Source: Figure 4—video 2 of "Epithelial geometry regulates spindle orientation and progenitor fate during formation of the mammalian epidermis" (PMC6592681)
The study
The authors live-image skin explants from mouse embryos to follow basal progenitor cells, which can divide within the plane of the epidermis or at an angle to it. They test whether the planar cell polarity gene Vangl2, and the shape and packing of the cells, affect division orientation.

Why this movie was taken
It is an example from recordings in which a cell's shape in interphase was measured and the same cell was then followed through division. The explant is E14.5 dorsal flank skin from a Vangl2 mutant embryo (Vangl2 ΔTm/Lp: one deletion allele, one Looptail point-mutation allele). Membrane-tdTomato (orange) marks cell membranes; there is no nuclear marker. Single panel, planar (face-on) view of the basal layer by spinning disc confocal. Z-stacks were taken every 10 min for 8–18 h according to the methods; the exact time per movie frame is not stated, and some frames are repeats. No clock or scale bar is visible in the frames supplied.

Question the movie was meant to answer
In this mutant, what shape does a basal cell have before mitosis, and how is its division oriented relative to the epidermal plane?

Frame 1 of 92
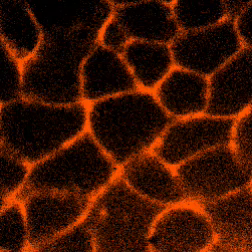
The basal progenitors form a packed epithelial sheet, most of them apparently in interphase. Membrane-tdTomato outlines straight-sided, close-fitting polygons, consistent with tension balanced across shared cell–cell contacts. The cell at the centre is broad and angular, with five or six neighbours and no cleavage furrow, so it has probably not entered mitosis; without a nuclear marker, shape is the only cue. One cell near the lower edge has a smooth, round, strongly labelled outline. It may have rounded for mitosis, but a single plane cannot establish that.

In embryonic epidermis generally, these progenitors sit on a basement membrane. Division within the plane keeps both daughters basal and enlarges the sheet, whereas an angled division can place one daughter above and feed stratification. Vangl2 is a core planar polarity protein that helps align structures such as hair follicles along the body axis. Its loss could tilt the spindle directly, or indirectly by changing how cells are shaped and packed: crowded, tall cells might favour angled division and flat, wide ones planar division.

In this mutant, neighbouring cells already differ markedly in area at this level. Their height is not visible face-on, so a small outline need not mean a small cell. The test is how interphase shape relates to the later division.

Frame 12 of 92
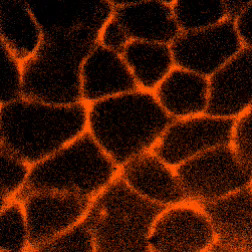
The epithelium shows no change: every junction, vertex and cell outline holds its place, the central progenitor keeps its angular interphase-like shape, and the round cell near the lower edge neither furrows nor flattens. Even the fine grain of the membrane-tdTomato signal appears to repeat, so these are probably copies of one time point. The stillness therefore says nothing about how stable the junctions are or how long the round cell stays round; its mitotic status remains open. What this interval does provide is the central cell's starting shape, broad in the plane and only modestly elongated, against which any later rounding and division can be compared.

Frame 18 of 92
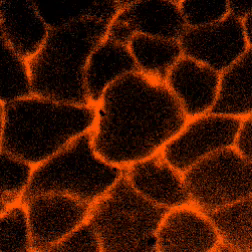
The central progenitor is probably entering mitosis. Its straight sides have bowed outward, its pointed lower corner has become a smooth arc, and its outline at this level has enlarged, mostly toward the two neighbours above it, which are now indented and smaller. Those deformed neighbours suggest that the cell is pushing outward, although some of the gain could come from a tall cell shortening or from a shift in focal level. In other animal cells, mitotic rounding comes from RhoA-driven actomyosin tension at the cortex together with raised internal pressure, which makes room for the spindle.

The cell stays in contact with its neighbours all round, and its left side remains flattened, so rounding is incomplete. No furrow has formed, and without a nuclear or spindle marker the division axis is still unknown. In this mutant, then, a broad interphase cell can begin rounding. The round cell near the lower edge keeps its shape without dividing.

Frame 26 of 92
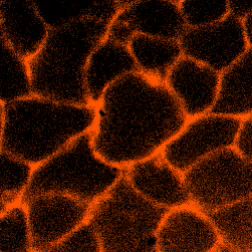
The epithelium shows no change: the partly rounded central progenitor keeps the same outline, with its left side still flattened and no furrow, and the neighbours it indents neither recover nor yield further. Even the grain of the membrane-tdTomato signal appears to repeat, so these are probably copies of one time point, as in the earlier still stretch. The stillness should therefore not be read as a metaphase pause or a stall in rounding, and it gives no measure of how long this Vangl2 mutant cell spends in mitosis.

The held view does show the cell still in close contact with its neighbours around its whole outline at this level. Its slightly uneven shape cannot be used to predict the division axis, because the spindle is unmarked and any tilt would lie out of this plane. The round cell near the lower edge is also unchanged, and its mitotic status stays open.

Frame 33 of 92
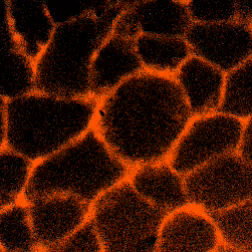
The central progenitor has completed most of its mitotic rounding: its flattened left side and lower-left bulge have drawn in, leaving a nearly circular outline. Because the enclosed area has changed by only a few percent, after the much larger expansion of the previous step, this looks more like the cortex evening out its tension than further outward pushing. That strengthens the case for mitosis, probably around prometaphase or metaphase, though the chromosomes and spindle are unmarked.

The neighbours stay attached as the cell changes shape, and the lower-left neighbour occupies the space it gave up. Membrane-tdTomato forms a broader, softer rim around the cell, probably because its curved walls now slope through the optical section.

Loss of Vangl2 function has not prevented rounding here. With no furrow and little elongation left in the plane, this face-on outline cannot predict the division axis or reveal a tilt. The round cell near the lower edge still shows no furrow.

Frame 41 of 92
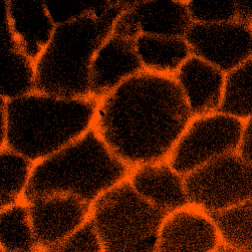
The central progenitor shows no further change: it keeps the nearly circular outline it reached by frame 33, with no furrow, no elongation and no loosening from its neighbours. The membrane-tdTomato grain repeats once more, so this is probably another held time point and cannot be read as a metaphase pause or a spindle checkpoint delay in this Vangl2 mutant cell.

The division axis therefore remains undecided. If the cell divides within the plane, it should next lengthen and pinch face-on into two daughters side by side. If it divides at a steep angle, one outline could persist or shrink at this level while the other daughter lies above or below. The surrounding cells and the round cell near the lower edge are also unchanged.

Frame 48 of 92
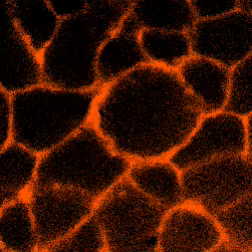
The central progenitor has spread wider in the plane of the epidermis without becoming more elongated. It takes up about 15% more area at this level, mostly toward the smaller right-hand neighbours, and its outline is a broad oval about as far from a circle as it was at frame 33. It has no furrow and stays attached all round, so it is probably still rounded and awaiting anaphase. The upper-left neighbour has shrunk further, as expected if the mitotic cell still presses outward.

Early anaphase within the plane is possible but weakly supported, because it should lengthen the cell along one axis and narrow it across the other. In this study's wild-type planar example, the rounded cell is also mildly oval, about 10–15% longer than wide, for two time points before it splits, so an oval like this need not mean anaphase. Membrane-tdTomato outlines also sharpened elsewhere in the field, so a different level through curved walls could account for part of the widening. A furrow across the short axis would settle it.

The round cell near the lower edge has become more angular on one side without furrowing, which weakens the suggestion that it was mitotic.

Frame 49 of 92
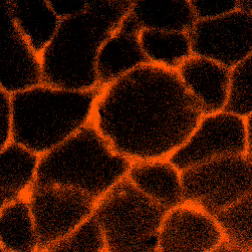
The epithelium shows no change: the central progenitor keeps its broad oval outline, with the blunt end still facing the junction of the smaller right-hand neighbours, no furrow, and unbroken contact all round. The membrane-tdTomato grain repeats, so this is probably the same time point held again. It cannot show whether the cell is pausing before furrowing, and it does not independently confirm the spreading seen at frame 48.

A rounded cell that has not yet entered anaphase remains the simplest reading, perhaps cut at a slightly different level, with early anaphase along the long axis of the oval as a weaker alternative. Neither side of the short axis is pinched inward, where a contractile ring would be expected to draw in the membrane if this Vangl2 mutant cell divides within the plane. Its division orientation is still undecided.

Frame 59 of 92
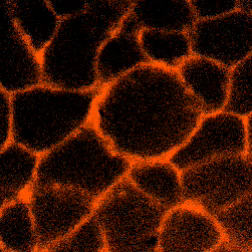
The central progenitor is still at the stage reached by frame 48: a broad, smooth oval that touches its neighbours all round, with no furrow on either flank and no new membrane across its middle. Every surrounding junction also holds its place and the membrane-tdTomato grain repeats, so this is probably the same time point held longer. The stillness says nothing about how long this Vangl2 mutant cell spends between rounding and cytokinesis.

The division axis is therefore as open as before. The wider outline rests on effectively one observation, and a mildly oval metaphase cell, perhaps cut at a different level, explains it at least as well as early anaphase within the plane. In mouse epidermis imaged every 5 min, anaphase typically lasts only about two frames before membrane separates the daughter nuclei (PMC6959978). With z-stacks 10 min apart, the next real time point could already show a deep furrow or two separated daughters.

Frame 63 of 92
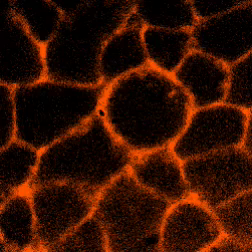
The central progenitor has become almost perfectly round and smaller at this level, without a furrow. Its enclosed area has fallen by a quarter to 30%, and its width has shrunk more than its height. The neighbours remain attached and have moved into the vacated space, on the right and at the lower left.

The wider outline seen at frame 48 was therefore probably not planar anaphase, which should have led to further stretching and pinching rather than a return to a circle.

The cell may still be in metaphase, with cortical tension making it more compact, or it may be lengthening through the depth of the sheet ahead of an angled division. The second would fit a shrinking single outline, but so would a section nearer one end of a sphere. Shrinkage alone does not decide the axis: in this study's wild-type planar example the rounded cell also loses about 12% of its area at this stage, though less than here. The small membrane speck inside the cell could be a vesicle or a fold and does not mark a division plane. The dark pit at its left edge stays fixed in the image, so it is not evidence of a gap between cells.

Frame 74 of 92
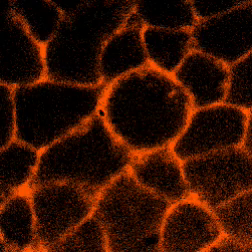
The epithelium shows no change: the central progenitor keeps the compact, round outline it had at frame 63, without a furrow or a second daughter outline, and its neighbours hold the space they gained. The membrane-tdTomato grain repeats, and even the small speck inside the cell sits in the same place, so this is probably one time point held. It gives no measure of how long this Vangl2 mutant cell stays round, and the speck's fixed position cannot tell a drifting vesicle from an anchored membrane fold.

The two readings of the smaller outline therefore stand: a metaphase cell that is more compact or cut nearer one end, or a cell lengthening through the depth of the sheet ahead of an angled division. Two daughters side by side at the next real time point would favour planar division. A single outline that shrinks further or relaxes into a polygon would suggest that a sister lies above or below, though only the z-stack could confirm it.

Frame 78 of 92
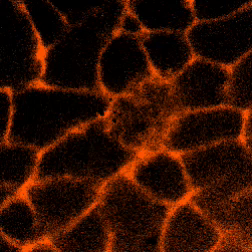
The central progenitor is probably dividing, or has just divided, at an angle to the epidermal plane. Its crisp circular outline is gone, replaced by a smaller, irregular patch of diffuse membrane-tdTomato, with no pair of side-by-side daughters. In this study's wild-type planar example, by contrast, the rounded cell gives way directly to two distinct outlines pressed together. Haze is expected where membrane lies nearly flat in the section, as at a cleavage furrow or new boundary between stacked daughters, or at the sloping cap of a cell mostly above or below. Signal rises several-fold only where the cell lay, while surrounding junctions stay sharp, so a general loss of focus is unlikely.

The upper-left neighbour has grown by about 30% into the freed space and the lower one has become rounder, as though the mitotic cell no longer pushes back here. A darker pocket on the left, with haze toward the upper right, might be one daughter beneath a tilted boundary, but this is a guess. The shrinkage at frame 63 now fits lengthening through depth better than simple compaction.

Late anaphase and cytokinesis cannot be separated, and cell loss from this level is not excluded. If confirmed, this Vangl2 mutant cell divided out of plane despite its broad interphase outline.

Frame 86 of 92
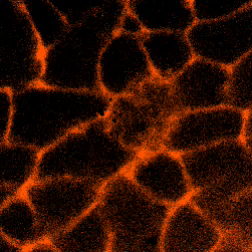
The epithelium shows no change: the central progenitor's former position still holds the same diffuse patch of membrane-tdTomato, with the darker pocket on its left and haze toward the upper right, and no second daughter outline has appeared beside it. The neighbours that bulged inward neither advance nor retreat, and the membrane grain repeats, so this is probably one time point held. The stillness does not show that cytokinesis has stalled or that the daughters have settled.

An out-of-plane division in this Vangl2 mutant cell remains the likeliest reading, but it rests on effectively one observation, and the cell could still be in late anaphase with a tilted furrow. Because both daughters cannot be identified in this plane, neither the division angle nor their final positions can be measured; a side view through the z-stack would be needed. The eventual angle may also not be fixed yet: in E16.5 mouse epidermis, oblique anaphase divisions reorient toward planar or perpendicular, mostly within 30 min (PMC6959978).

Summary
Basal progenitors share membrane contacts throughout this sheet, so one cell's mitosis reshapes its neighbours. No clock is shown, and the frames hold just six distinct time points. At frame 1 the central Vangl2 mutant progenitor is broad and angular. By frame 18 it has bowed outward, occupies about 40% more area at this level and indents the cells above it, and by frame 33 it is nearly circular, consistent with mitotic rounding. In other cells, cortical actomyosin tension and internal pressure drive this (PMC4696517). At frame 48 it is about 15% larger again but no more elongated, and by frame 63 it is almost perfectly round and more than a quarter smaller in area at this level, with no furrow. By frame 78, and still at frame 86, diffuse membrane-tdTomato replaces its crisp outline and the upper-left neighbour has expanded into the freed space. The likeliest reading is late anaphase or cytokinesis tilted out of the plane, with membrane lying nearly flat in the section. Contacts hold around the cell until then. If the time points are successive 10-min stacks, the sequence spans about 50 min.

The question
The movie answers partly. The pre-mitotic shape is clear face-on: at frame 1 the cell is a broad, only modestly elongated polygon (about 1.2 times longer than wide), larger than several neighbours at this level. Its height, and therefore whether it is flat or tall, is not visible. Division orientation is inferred. Frames 78–86 show no side-by-side daughters, whereas the study's wild-type planar example goes from a rounded cell to two adjoining outlines in one time point, so an angled or perpendicular division is more likely than a planar one. The smaller single outline at frame 63 fits this but is weaker evidence, because the wild-type cell also shrinks somewhat before dividing in the plane. The oval at frame 48 was not followed by furrowing. The angle cannot be measured without a side view and a spindle or chromosome marker, and one cell cannot show that Vangl2 loss caused the orientation.

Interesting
1. The upper-left neighbour loses about a fifth of its area as the progenitor rounds and widens (frames 1–48), and by frame 86 is larger than at the start and rounder than at frame 48. Neighbours may yield elastically to mitotic pressure and then recover. I am fairly sure of the shape change, less of the cause; volume measurements from the z-stacks and laser cuts at the shared junctions would test it.

2. The progenitor's outline widens, then contracts before its membrane turns diffuse (frames 33–86). The spindle might tilt or rotate late, with the cell lengthening through depth; a focal shift could mimic this. In E16.5 mouse epidermis, division angles remain uncommitted past metaphase and oblique ones are corrected after anaphase onset (PMC6959978). Confidence is low to moderate. Imaging spindle poles and chromosomes in 3D every minute or two, in mutant and control, would test it.

3. The cell near the lower edge changes from smooth and round (frame 1) to pointed and angular (frame 86) without visible division. It may be responding to changing tension, or settling after an earlier division. The change is clear but the explanation is a guess; longer tracking with nuclear, myosin and differentiation markers would help.

